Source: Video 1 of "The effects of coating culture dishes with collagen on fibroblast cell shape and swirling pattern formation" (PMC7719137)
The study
The authors grow normal human skin fibroblasts (NB1RGB line) on polystyrene or glass dishes, with or without a collagen coating, and compare cell shape, movement, number and orientation. They also build a simple mathematical model of moving cells.

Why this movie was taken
It is the uncoated control, to be compared with a matching movie on collagen-coated glass. The 35-mm glass-bottom dish was treated only with the vehicle (1 mM HCl), then seeded with 60,000 cells and kept in a temperature- and humidity-controlled microscope. It is a single greyscale view; no fluorescent marker is described. Images were taken every 15 min for 90 h; the printed clock runs from 0h15m to 89h45m. Scale bar 500 µm. The frames do not name the coating; the file order identifies this as the uncoated dish.

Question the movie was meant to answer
How do the number, movement, shape and arrangement of the fibroblasts behave over time on uncoated glass?

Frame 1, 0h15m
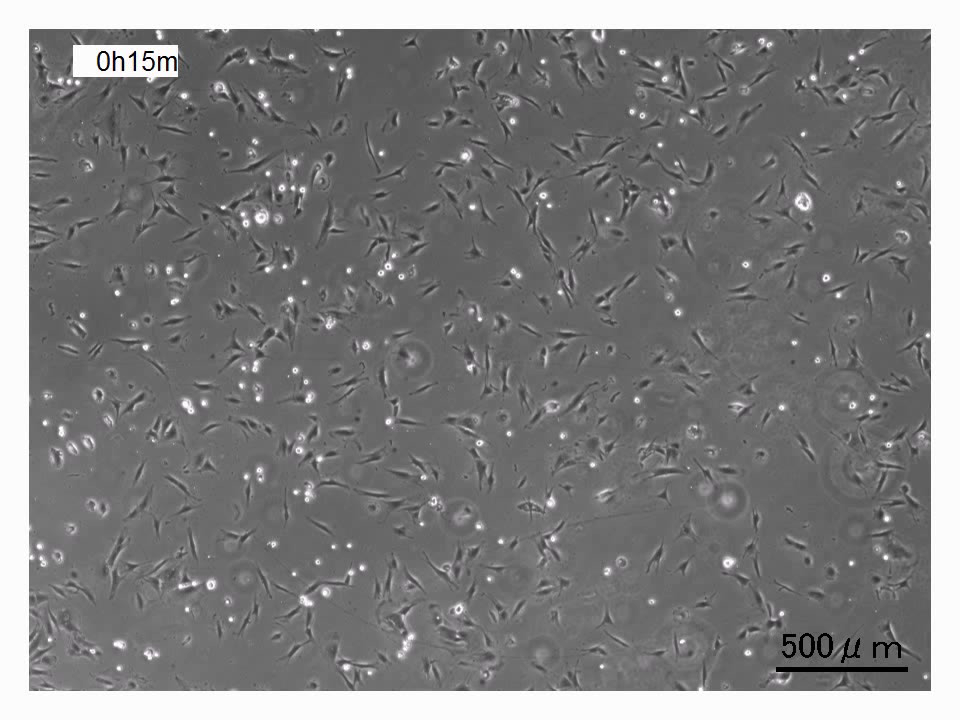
Human skin fibroblasts are anchorage-dependent connective-tissue cells. They grip a surface through integrins, pull on it with actomyosin stress fibres, and crawl by extending a front and retracting a tail. On this uncoated glass no collagen is supplied, so their integrins must probably rely on fibronectin and vitronectin adsorbed from serum, if the medium contains it, and on matrix the cells secrete themselves. The experiment asks how well that supports crawling and division, and whether crowding alone makes neighbours line up. In other fibroblast cultures, elongated cells that collide tend to turn parallel and build aligned patches.

At 0h15m most cells have already attached and polarised: they are flat, phase-dark spindles or three-pointed stars, roughly 100 µm long. Spreading this far usually takes hours, so the clock probably started well after seeding. The population is sparse, with bare glass between most cells and a few loose clusters. Long axes point in all directions, with no order shared across the field, as expected when few cells touch. The scattered bright, round bodies are cells or fragments not spread on the glass. They could be unattached, dying or, in some cases, rounded for mitosis, and one frame cannot separate these. Movement and division cannot yet be judged.

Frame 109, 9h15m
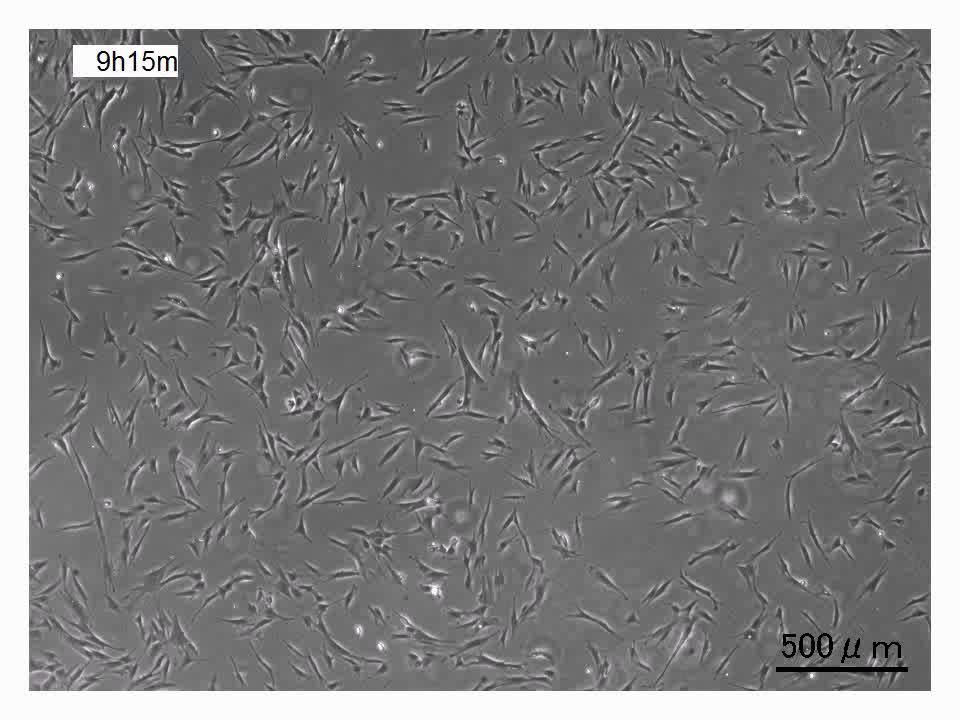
The fibroblasts are finishing attachment and have become an actively crawling population. The bright, round bodies dwindle steadily, most of them gone by about 6 h, while the glass carries more flat, dark cells. The simplest reading is that many were late-settling cells whose integrins gained a grip and let actin-driven protrusions flatten them; others may have been dead cells that drifted off. Mitosis cannot explain most of them, because dividing cells would be replaced by new rounded ones. For the same reason, the gain in spread cells over nine hours probably owes more to attachment than to division, though some divisions may be hidden in it.

Many cells are now longer, slimmer spindles, and the clusters and gaps have been rearranged, so uncoated glass clearly supports polarity and migration. Neighbours lie parallel in small groups of a few cells, but these groups point in different directions. Contacts are still too few to produce order across the field.

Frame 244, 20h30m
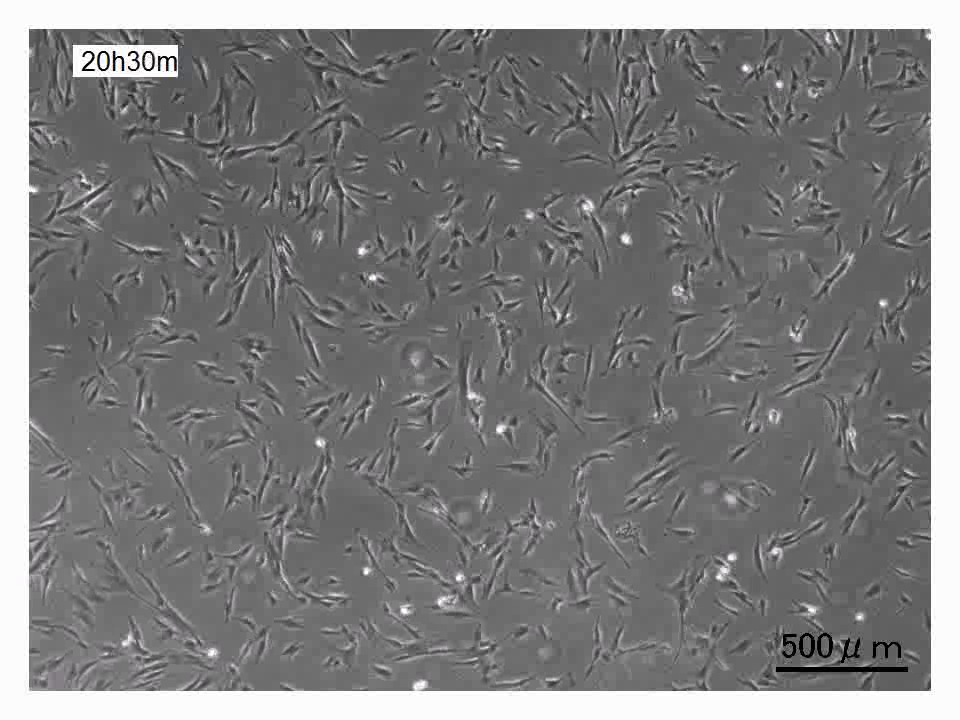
The fibroblasts are probably entering their first strong wave of division. Bright, round cells were rare until about 13 h, begin to reappear by about 15–17 h, and now number roughly two dozen across the field. Unlike the early bodies, they arise from an already spread population and appear at different places each time, as expected if each cell rounds only briefly. In mitosis, cells dismantle most focal adhesions and stiffen their actomyosin cortex, then divide and respread. Fibroblasts freshly detached and reseeded often need most of a day to re-enter the cycle and reach mitosis, which fits this delay. Individual divisions cannot be followed at this spacing, so some rounded cells may be dying, and a clear rise in number is not yet evident.

Spread cells keep crawling, reshuffling clusters and gaps within a couple of hours. Small parallel groups and short chains form, but their directions still differ and bare glass remains plentiful, so contact guidance between neighbours stays local.

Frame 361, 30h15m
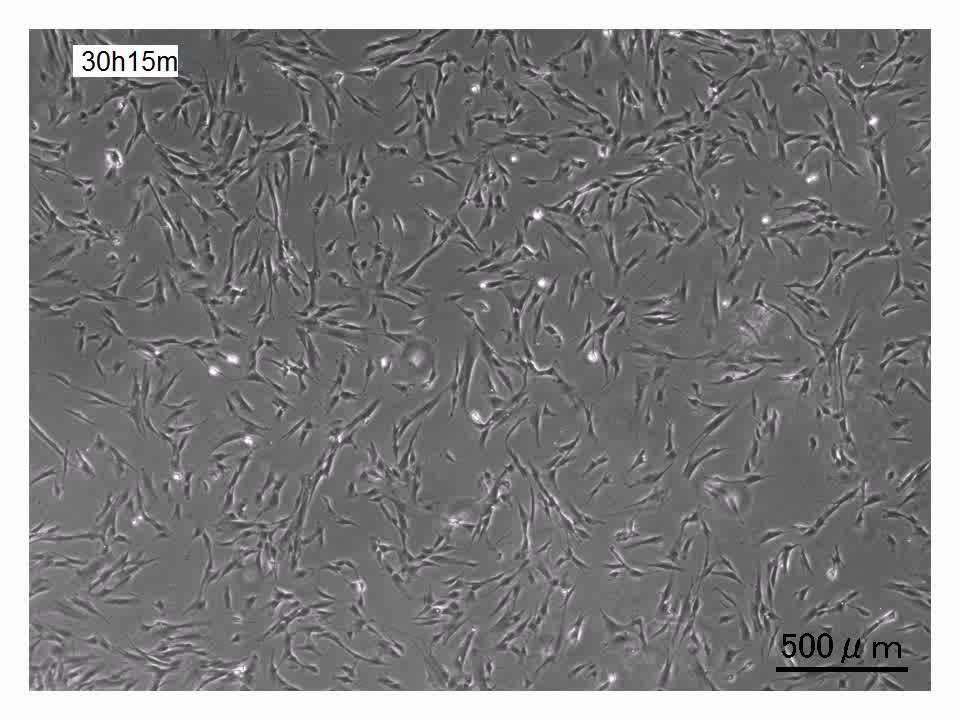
The fibroblasts pass the crest of this first division wave and then slow for a few hours, while the cells already added make the dish visibly more crowded. Bright, round cells stay frequent to about 21h, ebb to the lowest level of the interval near 26h30m to 27h00m, roughly half the crest, and recover to about one to two dozen by 30h15m. They keep changing position and no pile of detached bodies builds up, which favours brief mitotic rounding over widespread death. Most rounded cells hold their place for only about half an hour to an hour, so a couple of hundred could pass through in ten hours. That is enough to explain the gain of roughly a fifth to a third in spread cells, although not every rounded cell need have divided. A crest followed by a lull suggests that reseeding left many cells in a similar cycle phase.

The cells remain motile. Most parallel bundles and end-to-end chains form, bend and break up within a few hours, so contacts are probably still weak and temporary, with each cell's own crawling often overriding alignment. More collisions now give more local parallel groups, but neighbouring groups still point in different directions and bare glass separates many of them. Density has not yet imposed any order across the field.

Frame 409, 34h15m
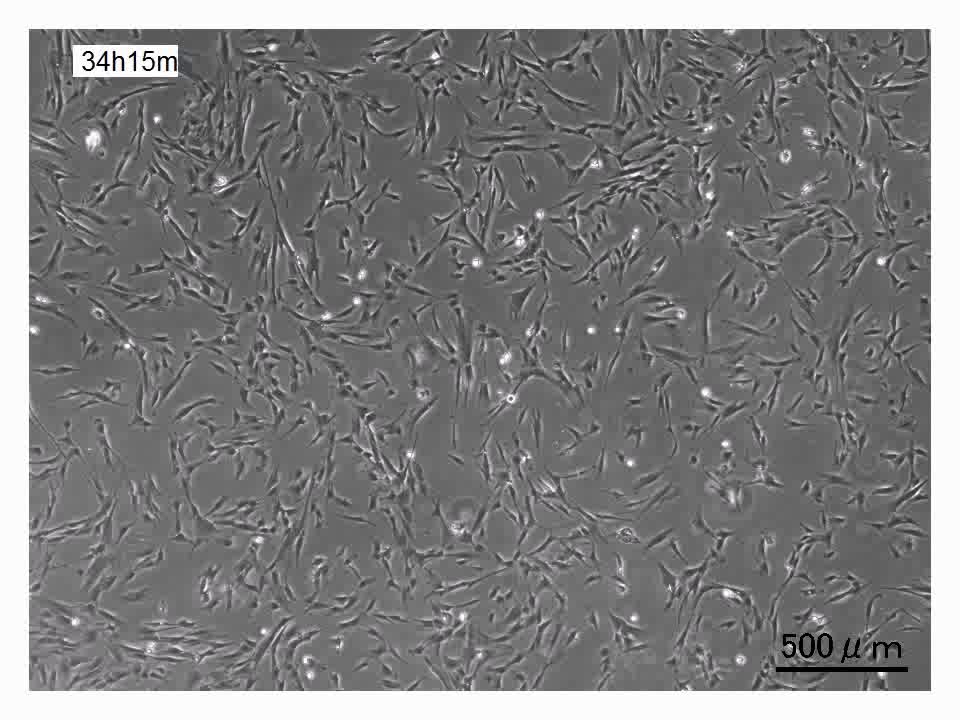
The fibroblasts probably enter a stronger, partly synchronised burst of division. Rounded cells are fewest at about 31h00m to 31h45m, then nearly double within about an hour from 32h00m and reach roughly three to four dozen per view by 34h15m. Most appear at new places among spread cells and are gone within an hour or so, and two rounded cells briefly sit side by side at 32h45m, as sister cells would after cytokinesis. The lull followed by a sudden rise suggests cells sharing a cycle phase set by reseeding, perhaps including daughters of the earlier wave, though lineages were not traced. A few bright bodies persist for an hour or more, one of them throughout, and are more likely dead or detached. Spread cells increase by only about a tenth.

Crawling still reshapes most groups. One oblique bundle, however, lasts all four hours and broadens as neighbours line up alongside, suggesting that denser groups stabilise alignment. Other patches still point in different directions, with bare glass between them.

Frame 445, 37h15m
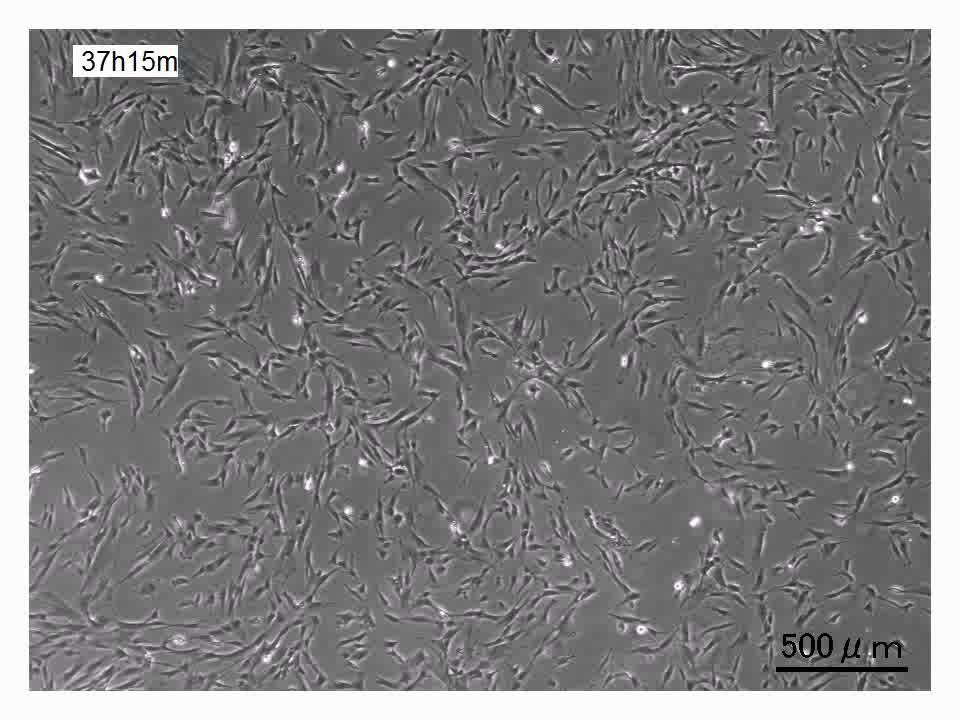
The fibroblasts reach the height of their division burst and then hold close to it: rounded cells are most numerous at about 35h15m to 35h45m, ease for an hour, and are back near three dozen or more per view at 37h15m. Most again vanish from their places between views while spread cells fill in around them, which fits cells finishing mitosis and regripping the glass rather than dying, while others round up to replace them. Short, small spindles are common among the longer cells and some may be new daughters, but the gain in spread cells is modest over three hours. A bright body near the edge of the field persists throughout and is probably dead or detached.

Crawling both builds and dismantles local order. The oblique bundle lengthens into a stream as cells join end to end, and a curved parallel group assembles beside it from about 35h45m. Meanwhile a nearby upright bundle narrows from several cells to a thin strand, and a fan-shaped group loses members. Contact alignment is therefore still reversible, and large bare gaps separate patches with different directions.

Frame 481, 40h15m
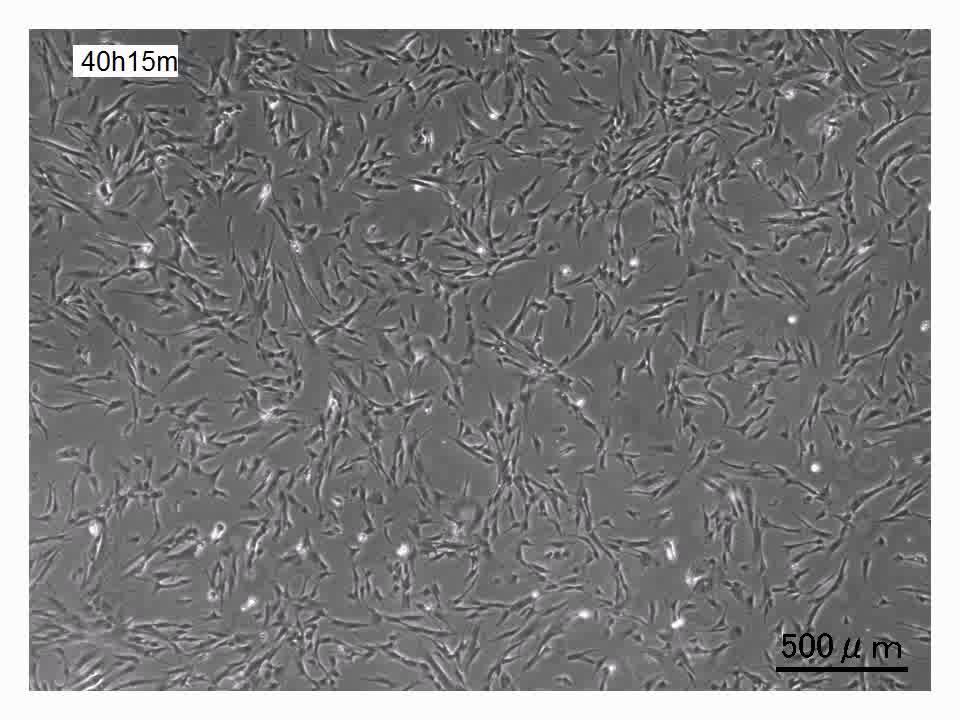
The fibroblasts keep dividing at the raised rate that began at about 32 h: roughly three dozen or more rounded cells are present in most views up to 39h45m, with fewer by 40h15m. A burst that stays high for so long suggests that cells are dropping out of step and the synchrony is blurring. Most rounded cells again change place between views. One close pair at 38h45m has lost its round shape within an hour, consistent with sisters respreading. Spread cells look only modestly more crowded, and bare glass remains.

Crawling keeps undoing local order. The oblique stream loosens into a wider, less continuous band, which weakens my suggestion that denser groups stabilise alignment. Yet one long, slender strand carrying a bright spot holds nearly the same place and direction throughout while neighbours move around it, so motility varies between cells. New parallel and fan-shaped groups have formed elsewhere, but patches still disagree in direction, so at this density contact guidance probably remains local and reversible.

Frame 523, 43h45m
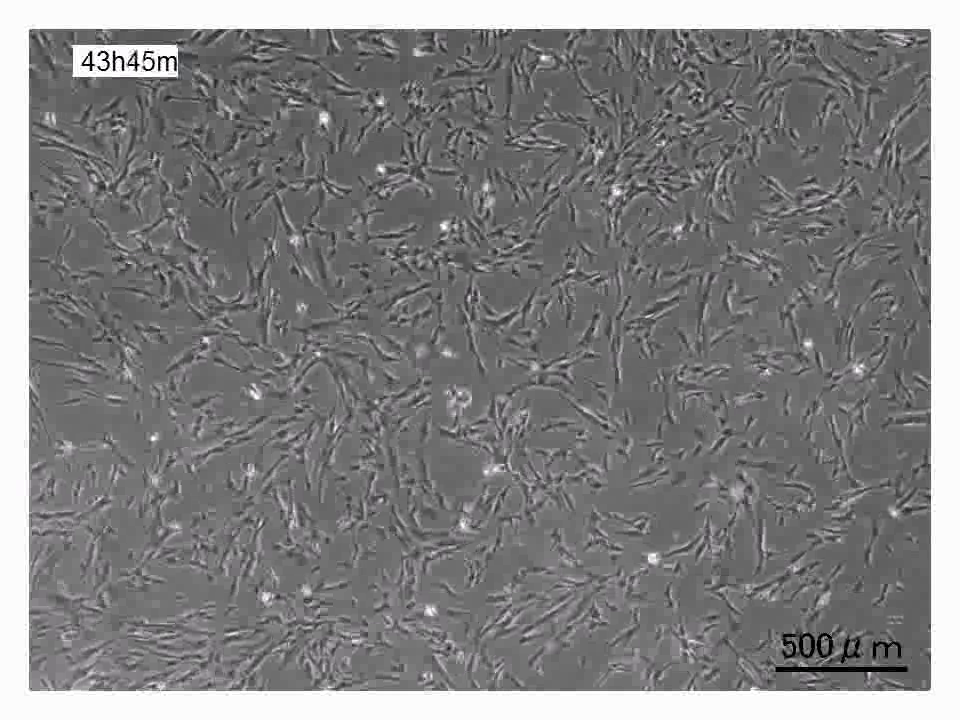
The fibroblasts keep dividing without a clear new peak: about two to three dozen rounded cells appear in most views, mostly at new places, as expected if mitoses are now spread over time. One rounded cell above a bare central gap stays from about 42h00m, swells into a double-lobed body by 43h15m and is a cluster of small bright lobes by 43h45m. That suggests blebbing, either in a dying cell or in daughters beginning to respread. Spread cells increase only slightly over these few hours, by less than a tenth.

Crawling continues to trade one local pattern for another. Short, scattered spindles link into longer curved chains, forming an arch around a gap by 43h15m, and a broad oblique parallel group gathers lower in the field. Meanwhile the fan-shaped group beside the larger bare gap thins out. That gap stays largely open, so cells probably follow their neighbours' flanks as well as free glass. The slender strand with the bright spot still holds its place. Patches continue to disagree in direction, so order remains local.

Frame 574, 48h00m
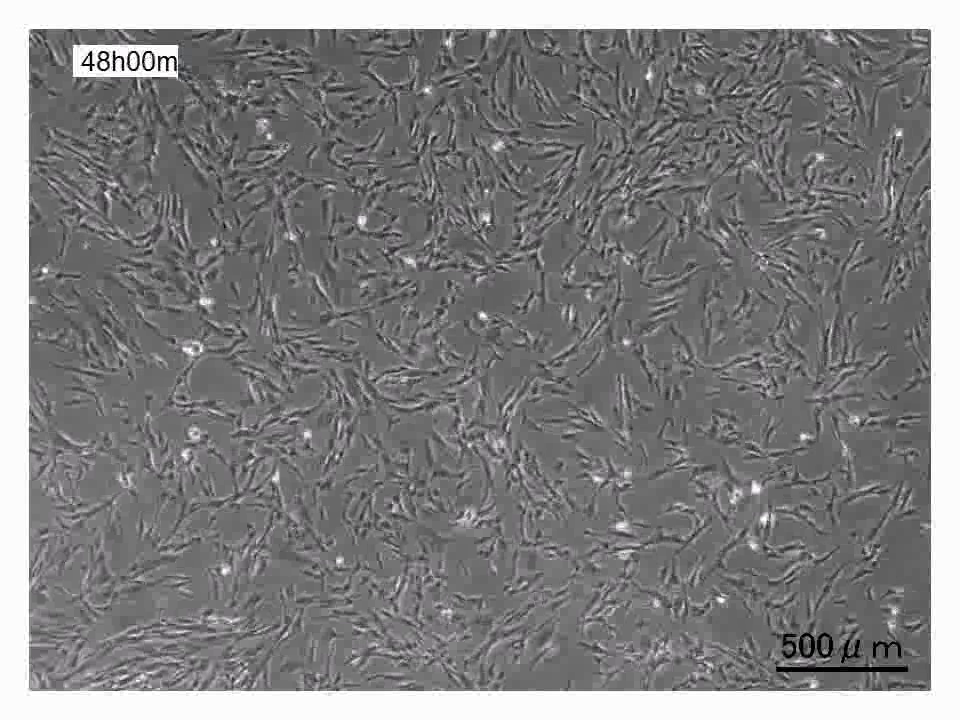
Division is adding cells, and crowding is becoming clearer: roughly two to three dozen rounded cells per view mostly keep changing place, while spread cells increase by about a tenth and bare gaps are smaller than at 43h45m. The lobed bright cluster above the central gap becomes two flattening bodies at 44h15m and blends with spread cells by 45h15m, which favours a division with respreading daughters over death. Just beside the same gap a bright, stretched body separates into two at about 44h00m, and both have flattened by about 45h00m, again as daughters would. Fibroblasts then colonise the central gap from about 45h15m.

Another bright clump stays below the central gap throughout. Bright material has sat near there for many hours already, far too long for an ordinary mitosis, so it is probably a dead cell or debris stuck to the layer.

Crawling still remodels local order. A central upright strand breaks up by 47h15m, and a curved transverse group crosses that region by 48h00m. Meanwhile broader parallel patches build in the upper left, upper centre and lower left. More frequent contacts probably enlarge these patches, but their directions still disagree.

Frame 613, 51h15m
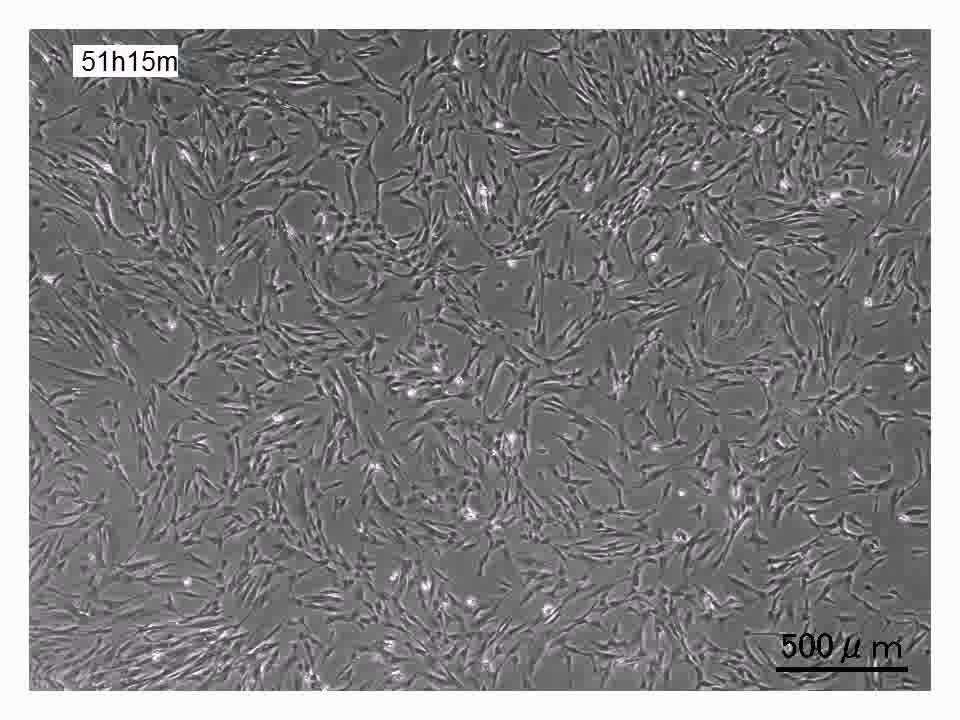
The fibroblasts are still dividing while crowding increasingly channels their crawling along one another. Rounded cells number about two to three dozen or a little more, dipping near 49h30m and recovering by 50h15m, too small and brief a change to call a new phase. Most again change place. A large, lobed rounded body beside a left-hand gap lasts until 48h30m, is already breaking into flatter pieces at 48h45m and is gone by 49h00m, so it probably respread, perhaps as daughters. The clump below the central gap remains, strengthening the case that it is dead or poorly attached. Cells look slightly denser, and sharper contrast at the end may exaggerate this.

Chains of cells now bend around several bare gaps, with curved borders especially clear from 50h15m, probably because cells follow their neighbours' flanks. Yet the oblique patches at lower left and upper right survive the whole interval while sparser groups rearrange. This gives some renewed support to crowding stabilising alignment, although patches still point in different directions.

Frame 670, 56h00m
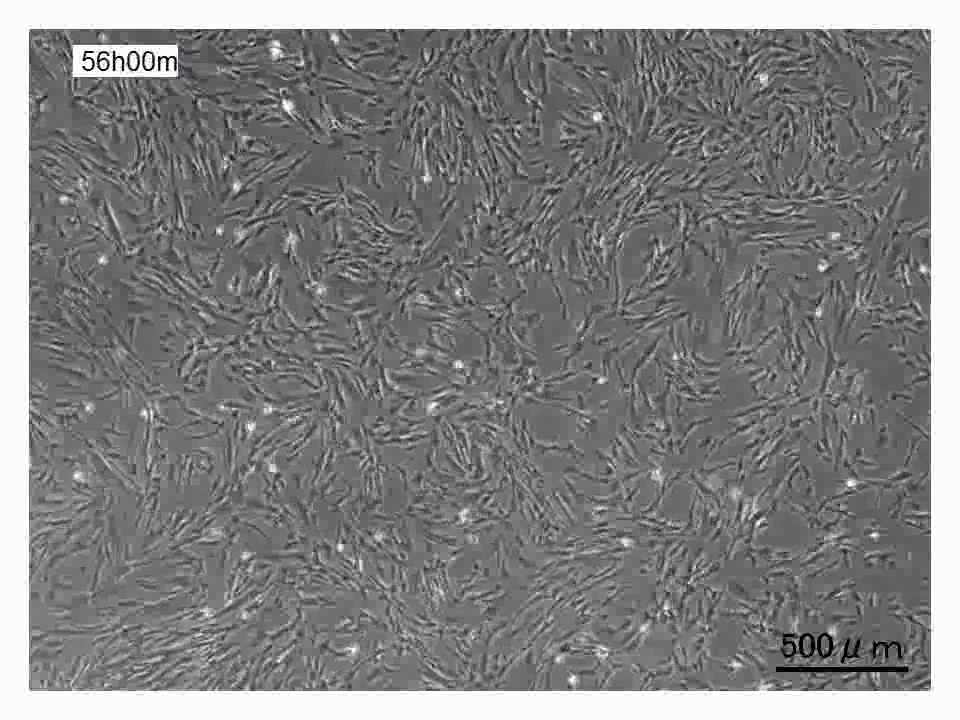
The fibroblasts are merging short chains into broader parallel patches, probably because division keeps raising the number of contacts. Over the first two days cells within about 200 µm of each other were hardly more parallel from one day to the next; now that local alignment has begun to rise. Rounded cells number about three to four dozen per view at 56h00m, mostly at new places, so division continues. But that is no more than at 37h15m, when there were about a third fewer spread cells, so the share of cells dividing has probably begun to fall. Spread cells are somewhat denser than at 51h15m and several gaps have shrunk, although softer contrast at the end makes the gain hard to judge.

The cells that curved around a left-centre gap hold until about 52h00m but have broken formation by 53h00m, so such borders are only temporary paths. Nearby, other cells link into an arching band by about 55h15m. Meanwhile the upper-central patch gathers more upright cells and persists, the lower-left oblique patch endures, and a broad stream sweeps across the upper right. This further supports crowding stabilising alignment, probably by limiting sideways turning.

Neighbouring patches still meet at mismatched angles, so order is growing patch by patch, not across the field. The bright clump low in the centre remains, probably dead or poorly attached.

